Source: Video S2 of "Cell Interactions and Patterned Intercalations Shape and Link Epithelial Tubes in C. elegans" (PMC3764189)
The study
The authors use live confocal imaging and 3D reconstruction of C. elegans embryos to follow the cells that build the pharynx, the valve and the intestine.

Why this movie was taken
To watch individual cells at the cyst stage, when pharyngeal and valve precursors surround a central midline. A lin-12 enhancer labels only the pm8 family: three muscle cells (pm8, pm3DL, pm4L) and one marginal cell (mc3L, labelled mc3DL here). Green is a plasma membrane reporter (mCherry::CAAX), red a nuclear histone reporter (HIS-GFP); colours are assigned for display. No mutation or treatment is mentioned. Left panel: horizontal plane. Right panel, pink border: transverse plane centred on the mc3DL nucleus, with basal at top and apical at bottom; the pink line on the left shows where it is cut. Asterisks, when present, mark unlabelled cells that express LAG-2, a Notch ligand. Filming begins around 330 min of embryogenesis; the printed clock runs from 0 to 69 min. No scale bar is visible in the first and last frames.

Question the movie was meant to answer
What do the outlines, edges and positions of these cells do over time, as seen in the two planes?

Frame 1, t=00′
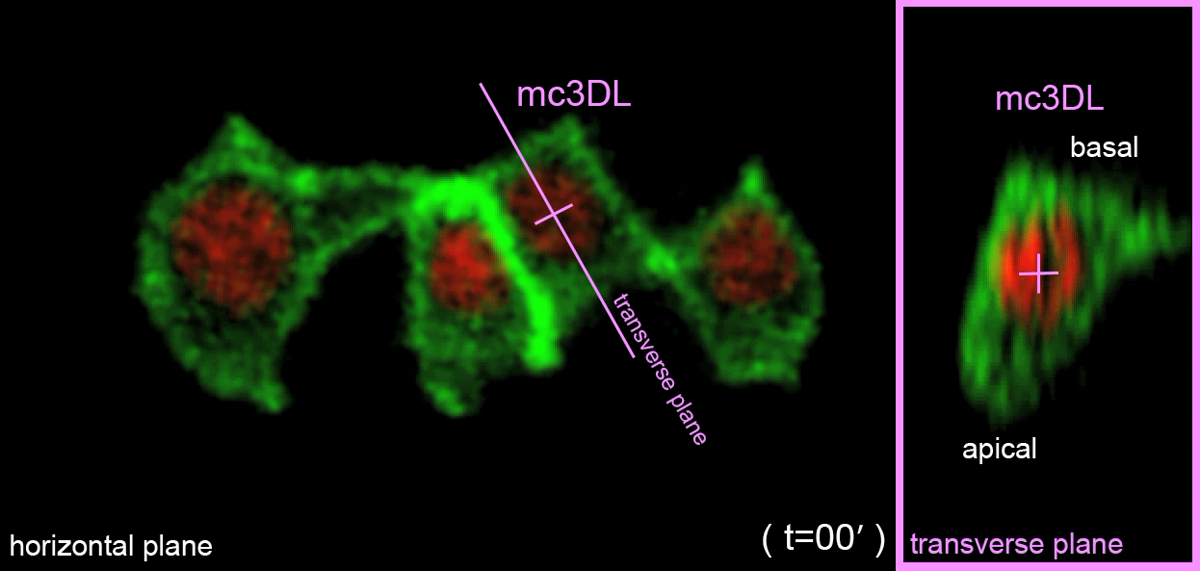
These four cells belong to an epithelium that is building a tube: pharyngeal and valve precursors stand around the embryo's midline, with apical ends facing the future lumen and basal ends facing outward. The lin-12 enhancer picks out only the pm8 family, so the dark gaps between its members are probably occupied by unlabelled neighbours rather than empty. In other work, pm8 responds to Notch signalling through LIN-12 and later becomes a single-cell ring at the back of the pharynx. The movie asks how the family's cells change their edges, contacts and positions as such tubes take shape.

At the start, all four cells are separate and appear to be in interphase, each with a rounded HIS-GFP nucleus. The horizontal plane cuts across the cells at the level of the nuclei, so the points and bridges it shows are lateral edges, where cells meet or reach between neighbours. One end cell reaches the central pair by a thin lateral bridge, while the cell at the other end meets mc3DL at a narrow contact. mc3DL and its inner neighbour share a long lateral border where mCherry::CAAX is strongest, probably because two membranes lie together there. Apicobasal shape shows only in transverse view: mc3DL is an oblique, one-sided wedge, broad basally with a sideways basal extension and narrower apically. A single frame cannot show whether these projections are advancing or retracting.

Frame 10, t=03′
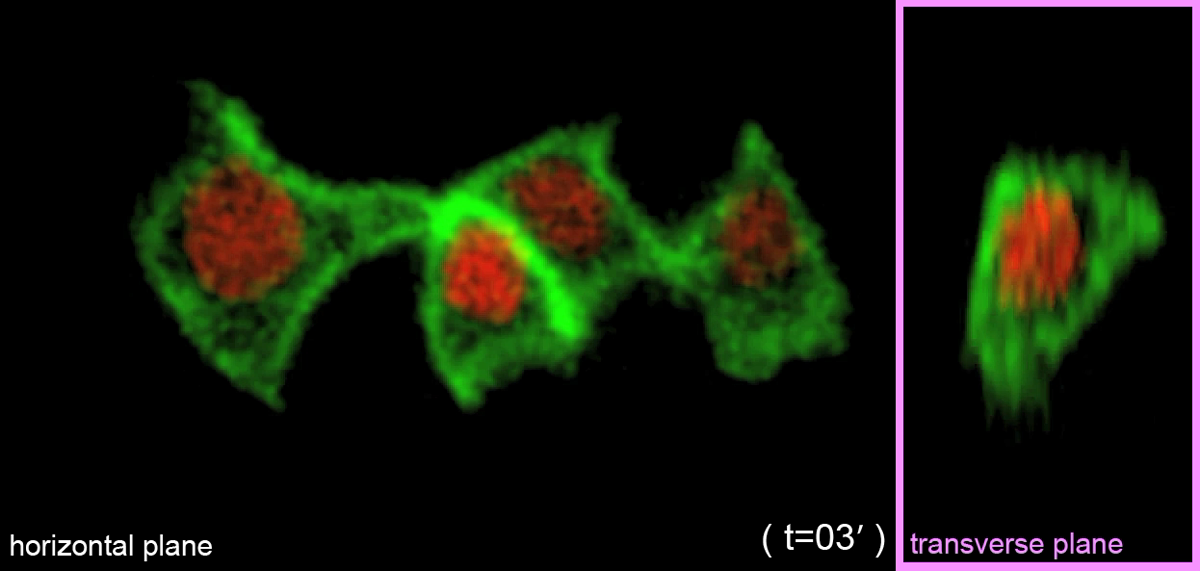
The cells remodel their edges within three minutes while keeping their neighbours, as expected of an epithelium whose adhesions hold while the cell cortex stays active. The end cell on the far side of mc3DL's inner neighbour sends an outer corner further out as a narrow projection, and its opposite corner sharpens. Its lateral bridge to the central pair persists and looks somewhat thicker. mc3DL also draws out a sharper outer corner, while in transverse view its sideways basal extension becomes shorter and blunter, so its lateral edges are probably extending on one side and retracting on another. Actin-driven protrusion and actomyosin contraction could produce this, but neither is labelled, and a small tilt of the embryo or change of plane could account for part of it.

The long mc3DL border remains the strongest mCherry::CAAX signal, and mc3DL keeps its narrow contact with the other end cell. All four nuclei remain rounded, so division is not driving the shape changes.

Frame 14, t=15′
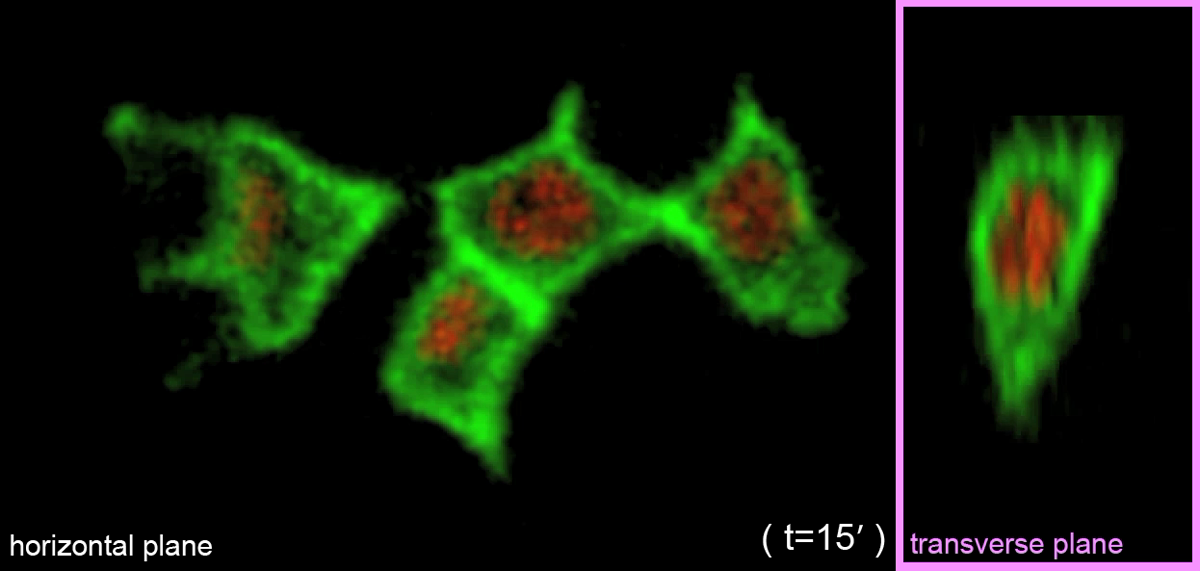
The pm8 family is now exchanging contacts as well as remodelling edges. The end cell's bridge to the central pair thins to a point by 12′, where a dark line separates the two membranes, and an open gap lies between them at 15′. mc3DL keeps its contact with the other end cell, where mCherry::CAAX is bright, probably because two membranes meet, so the release is selective. The separated cell also shows finger-like outer processes, perhaps slices through a body curved around unlabelled neighbours. Its nucleus shrinks to a sliver while mc3DL's stays in full section, so this cell is leaving the plane relative to mc3DL, which may exaggerate both changes.

mc3DL and its inner neighbour slide from overlapping to nearly end-to-end: their nuclei move about 40% further apart, and their curved shared border straightens and shortens, as junction remodelling under tension could do. In transverse view, mc3DL keeps its taper toward the apical side but loses its sideways basal extension, mostly between 12′ and 15′.

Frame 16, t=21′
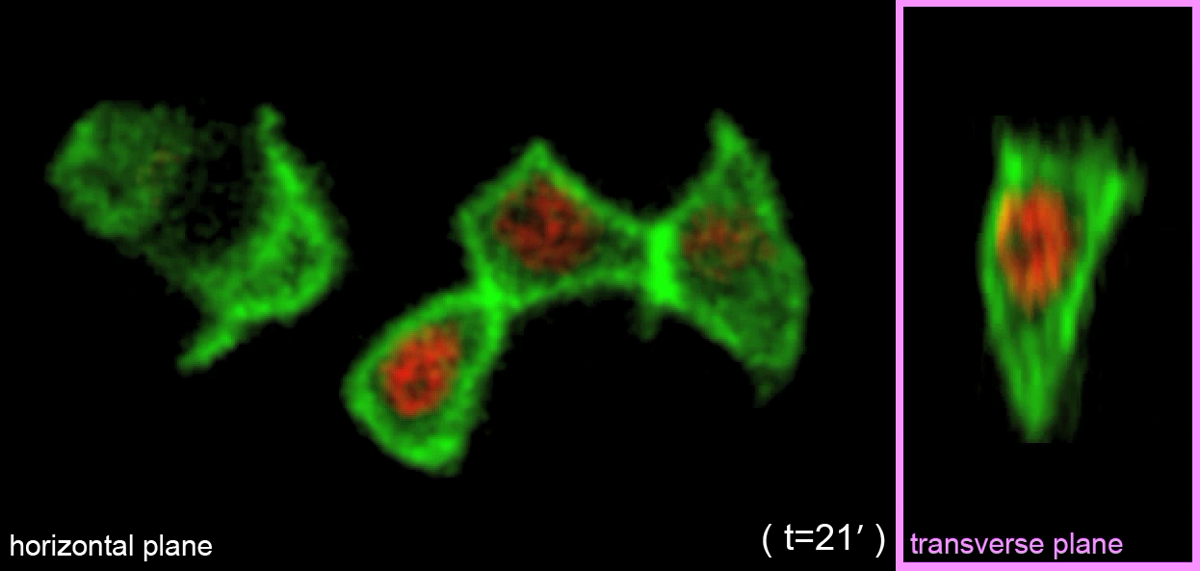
The family is still trading contacts, now within the chain of three. The border between mc3DL and its inner neighbour, still broad at 18′, shrinks to a narrow neck by 21′, and that neighbour, now the outer cell, becomes a teardrop with its former corner rounded off. Meanwhile mc3DL's contact on the other side grows from a point into a longer, mCherry::CAAX-rich border. One junction shortening as another lengthens is what intercalation would produce, although a shift in the plane could contribute.

The detached end cell stays apart. It encloses a dark round area at 18′ that opens on one side by 21′, so its "fingers" at 15′ were probably slices through a curved cell body. Its faint HIS-GFP lies in the lobe beside this area rather than inside it, so the hollow is not its nucleus and probably holds an unlabelled neighbour.

In transverse view, mc3DL begins to extend sideways again at its basal end, only slightly by 21′. Its apical part stays narrow and reaches further from the nucleus, about a fifth longer than at 3′. The cell is therefore stretching along its apicobasal axis as it tapers, which suits a cell being packed around a midline.

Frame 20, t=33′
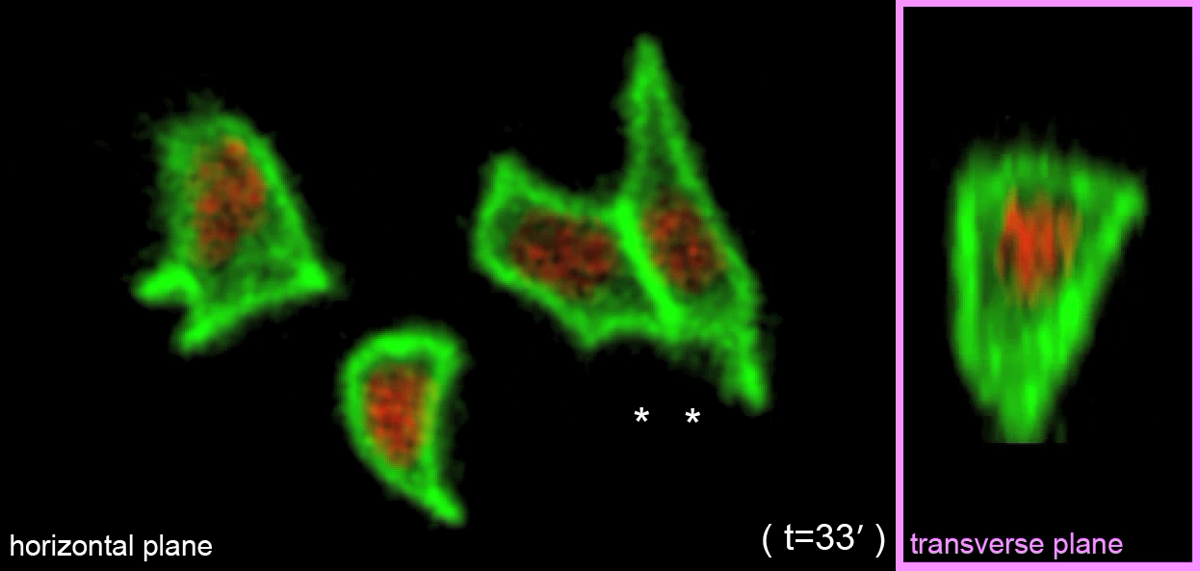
The junction exchange that began by 21′ now runs to completion. The outer cell stays tethered to mc3DL by a thin neck at 24′ and is free by 27′, its former attachment rounding off. Over the same minutes mc3DL's border with the other end cell lengthens into a straight, mCherry::CAAX-rich seam that then persists, which fits intercalation better than random jiggling. Unlabelled cells probably fill the new gap and now contact both separated partners.

mc3DL's remaining partner elongates at the same time: one projection grows until about 30′ and holds, and a second extends from its opposite corner by 30′. It is probably pm8, which lies at one end of the family beside a single member in the study's 3D rendering, but it is not labelled here. LAG-2 cells (asterisks) lie beside this pair, so Notch signalling is possible, but no activity is shown.

In transverse view, mc3DL broadens basally and, by 33′, through its lower body too, while its apical tip stays narrow. The view now cuts that tip off, so whether it is anchored cannot be judged. The detached end cell alternates between curved and compact profiles before its nucleus appears clearly, so its shape still depends partly on the plane of section.

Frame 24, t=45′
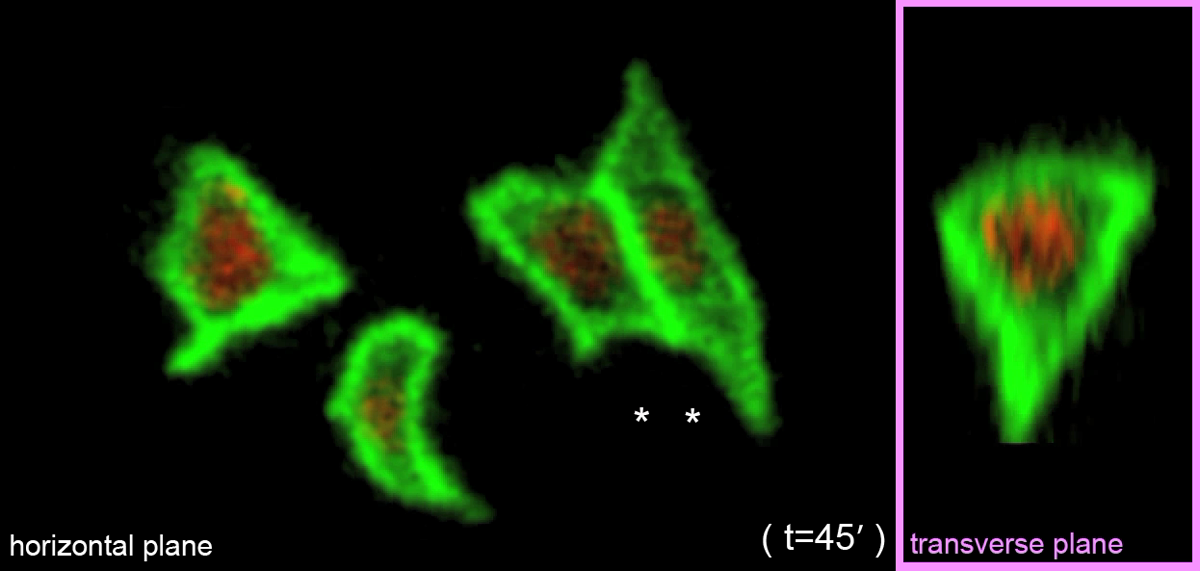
The family now settles into stable contacts while its free edges keep probing. The surviving pair's seam persists and lengthens, still rich in mCherry::CAAX, and no lost contact re-forms. The gap between mc3DL and the freed outer cell has roughly doubled since 27′, so the exchange looks lasting. mc3DL pushes a thin process beside the LAG-2 cells at 36′, draws it back to a stub by 39′, partly re-extends it at 42′ and has only a stub again at 45′, so this edge cycles within minutes. Such contact could aid LIN-12 signalling, but the movie does not report it. Its partner's long projection shortens and re-extends, while its opposite process stays extended past the LAG-2 cells.

The first cell to separate absorbs one of its two processes by 39′ and becomes triangular; the freed outer cell curves into a crescent with a longer tail, perhaps moulded around an unlabelled neighbour, though its shrinking nuclear profile suggests the plane is leaving its centre.

In transverse view, mc3DL loses its thick lower body by 39′, leaving a slender apical stalk beneath a broad base holding the nucleus; the middle of the cell fills out again by 45′ and the base widens further. Apical constriction or squeezing by neighbours could sharpen this wedge, which suits packing around a midline.

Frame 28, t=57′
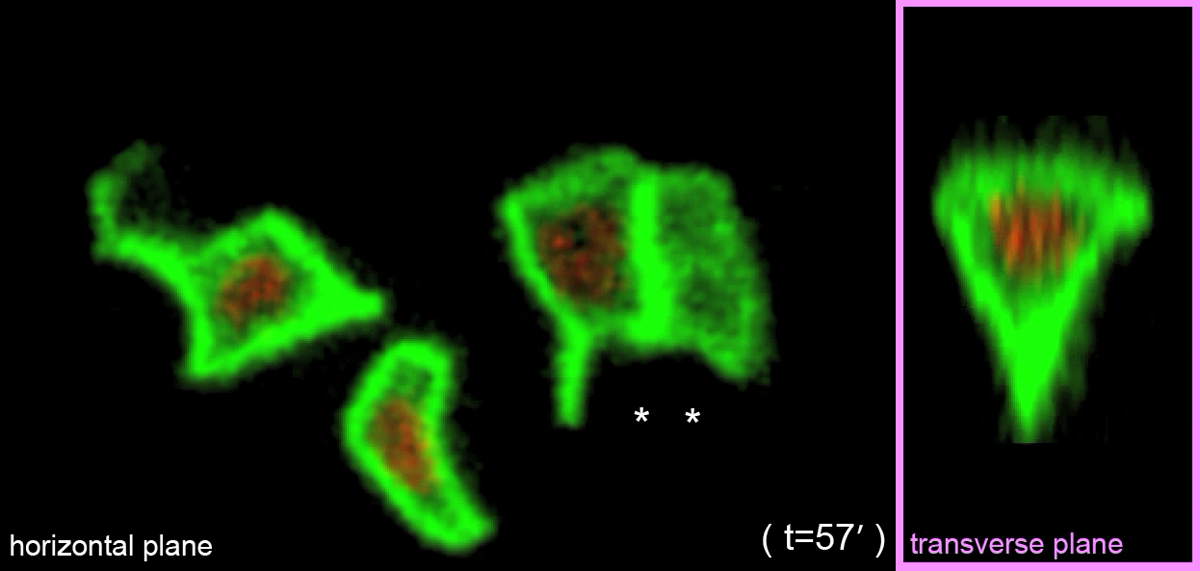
Mc3DL now holds its process beside the LAG-2 cells instead of cycling it: the stub at 45′ re-extends by 48′ and is visible in each view to 57′. The LAG-2 cells lie in the bay between this process and the partner's opposite corner. That arrangement could favour LIN-12 signalling, though neither contact nor signalling is reported here.

The partner itself changes most. Its process past the LAG-2 cells shortens, mostly by 57′, its opposite projection is gone by 51′, and its nucleus leaves the plane between 48′ and 51′ while mc3DL's stays in full section beside it. The partner has therefore probably shifted or tilted along the apicobasal axis relative to mc3DL, which also exaggerates the loss of its projections. If it is pm8, this could be an early part of the movement across the midline seen in the study's 3D rendering. The mCherry::CAAX-rich seam swings upright without breaking, so the contact survives this change.

The first-detached cell sends out a long hooked extension between 54′ and 57′, perhaps curving around an unlabelled neighbour, although a shift in plane could expose it this abruptly. It also comes closer to the crescent cell without touching it. The crescent cell straightens and its tail blunts, and its nucleus returns to view from 51′.

In transverse view, mc3DL's basal end is widest at 48′, narrows by 54′ and widens again by 57′ above a narrow apical stalk.

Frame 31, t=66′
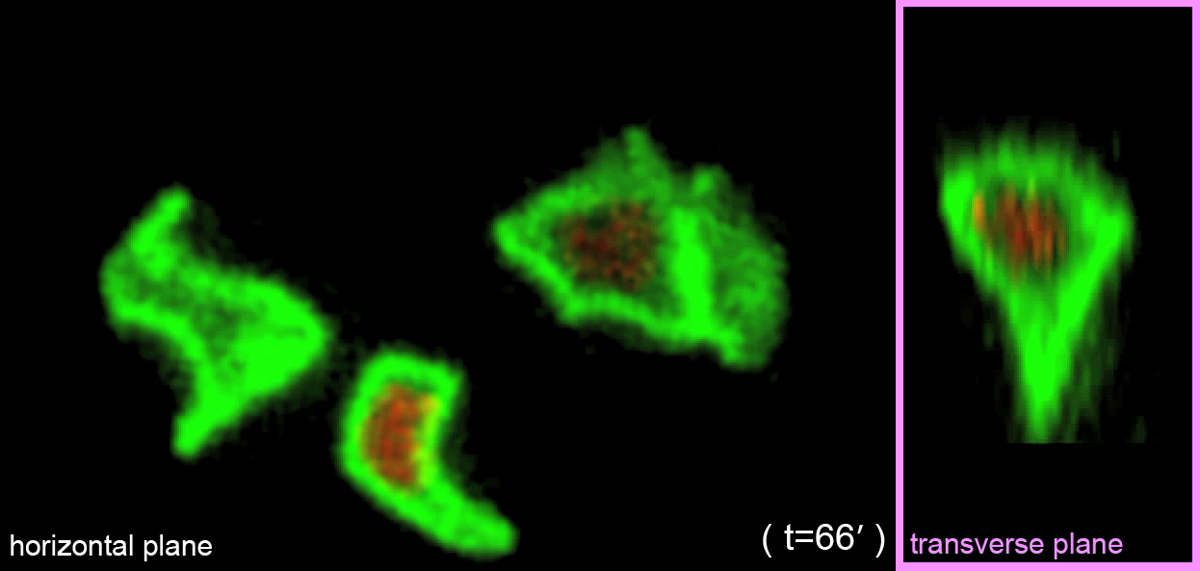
Mc3DL withdraws its process from beside the LAG-2 cells: it is present at 57′ and gone by 60′, leaving a smooth edge. It was held for about ten minutes, then lost, by retraction or by leaving the plane; the LAG-2 cells are no longer marked from 60′, so how near they remain is unknown. A brief contact could still carry a Notch signal, but none is reported here. The mCherry::CAAX-rich seam with its partner tilts and shortens somewhat by 66′ but does not break, so this contact outlasts the free edges.

The first-detached cell keeps its hooked extension, which thickens into a broad lobe by 63′ and narrows again by 66′. Its nucleus leaves view by 60′ as membrane signal fills its interior, while the nuclei of mc3DL and the crescent cell remain. The plane is therefore probably skimming this cell's surface, exaggerating the broadening. The crescent cell briefly hooks one end at 60′, then re-extends its tail.

In transverse view, mc3DL's base narrows slightly and becomes lopsided by 66′, while its apical stalk is about as thick as before and the nucleus stays basal. The transverse views at 60′ and 63′ are the same picture, so they sample only one of those times. Faint mCherry::CAAX now lies beside the stalk, probably part of a family neighbour reaching toward the apical side.

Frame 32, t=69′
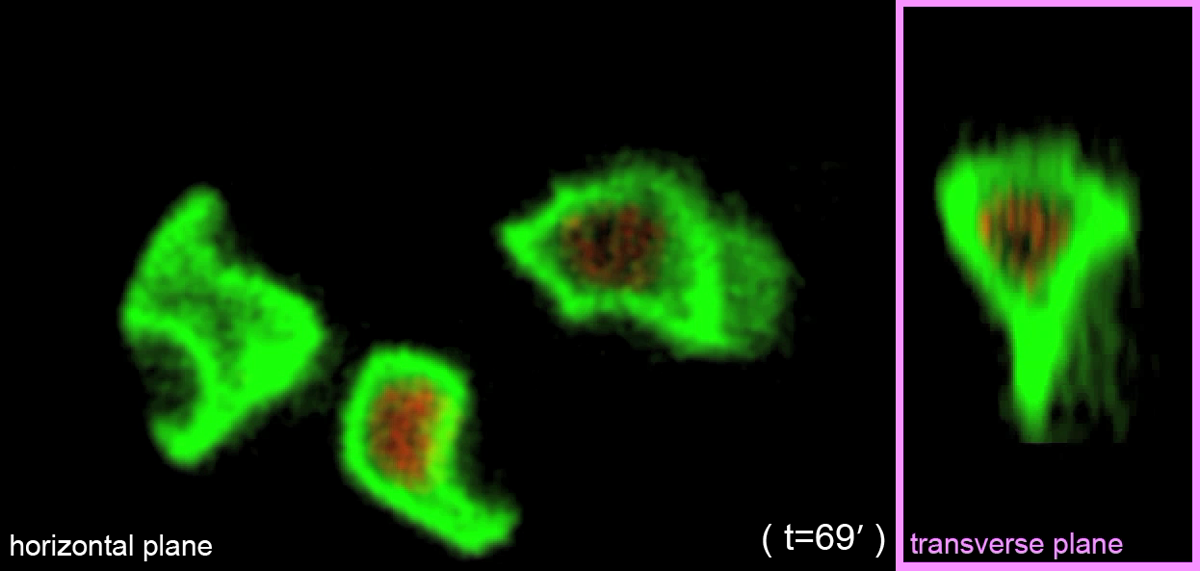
The family ends the movie still remodelling its free edges, while its last visible partnership holds. The first-detached cell broadens its hooked arm and deepens the bay beside it into a smooth, rounded hollow. This suggests that it wraps around an unlabelled neighbour; faint mCherry::CAAX inside the hollow may be a thin part of the cell lying just out of plane. mc3DL loses its outward point and rounds off, and its partner loses its corner projections. Their seam remains, but is sharp mainly at one end, perhaps because the junction is tilting out of the section.

The crescent cell keeps its curve and bends the tip of its tail.

In transverse view, mc3DL changes little: its base evens out around the nucleus, above a slender stalk that still has faint mCherry::CAAX beside it, probably from a neighbour. The view cuts off squarely at the apical tip, so whether the tip is anchored cannot be judged. Across 69 minutes, contacts were exchanged without any visible division, and mc3DL went from an oblique, one-sided shape to a taller, two-sided wedge with its nucleus held near the base.

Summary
The pm8 family belongs to an epithelium arranged around a midline. Its cells change shape and partners without visible division. At 0′ thin bridges or broader borders link all four cells. The bridge to one end cell narrows to a point by 12′ and is open by 15′. The border between mc3DL and its inner neighbour is still broad at 18′, narrows to a neck by 21′ and is gone by 27′; the gap there then widens about 2.5-fold by 54′. Meanwhile mc3DL's point contact with the other end cell, probably pm8, grows into a long seam by 33′, which tilts but persists to 69′. This selective loss and gain suggests intercalation, with unlabelled neighbours probably filling the gaps. Free edges keep extending and withdrawing, including mc3DL's process beside the LAG-2 cells (extended at 36′, held at 48–57′, gone by 60′). The partner's nucleus leaves the plane by 51′ while mc3DL's stays, so the two shift or tilt relative to each other.

In transverse view, mc3DL changes from an oblique cell with one sideways basal extension (0′) to a taller, two-sided wedge. It loses the extension by 15′, its apical part is about a fifth longer at 21′ than at 3′, and it broadens basally to a maximum near 48′ above a narrow stalk. Its nucleus stays toward the basal side. Forces, adhesions and lumen are not labelled.

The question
The movie answers partly. It clearly shows changing outlines: cells go from a linked group (0′) to two separated cells plus a pair (27–33′), and that arrangement lasts to 69′. Edges are dynamic throughout, with projections forming and disappearing within minutes. The horizontal plane crosses the cells at nuclear level, so these are lateral edges; in transverse frames, mc3DL's basal end varies in width while its apical part lengthens and stays narrow. Positions are less certain. Nuclei fade as the plane grazes some cells, the apical tip is cut off from 24′, the transverse views at 60′ and 63′ are the same picture, and most neighbours and the midline are unlabelled. Individual migration therefore cannot be separated fully from tissue movement or plane changes. mCherry::CAAX also brightens nearly 1.8-fold and partly saturates, so a brighter seam does not show stronger adhesion.

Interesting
1. One seam survives while two other contacts are lost. Adhesion or tension may differ between partners. I am fairly confident of the pattern, but not its cause. Imaging tagged HMR-1/cadherin and myosin in full 3D, then cutting individual junctions by laser, would test this.

2. mc3DL cycles a process beside the LAG-2 cells, then holds it for about ten minutes. It could carry a brief Notch contact or simply explore. Confidence is low, since contact is not shown and the process may leave the plane. Labelling LAG-2 cell membranes alongside a live LIN-12 activity sensor, then ablating the LAG-2 cells, would help.

3. Two separated cells become concave: the first-detached cell at 18–24′ and again by 69′, and the crescent cell from 27–33′. They may mould around unlabelled neighbours; at 18–21′ the first cell's nucleus lies beside the hollow, not in it. Confidence is moderate for the shapes and low for wrapping. Labelling all membranes in a second colour, then ablating the neighbour, would show whether the hollow is occupied and depends on it.

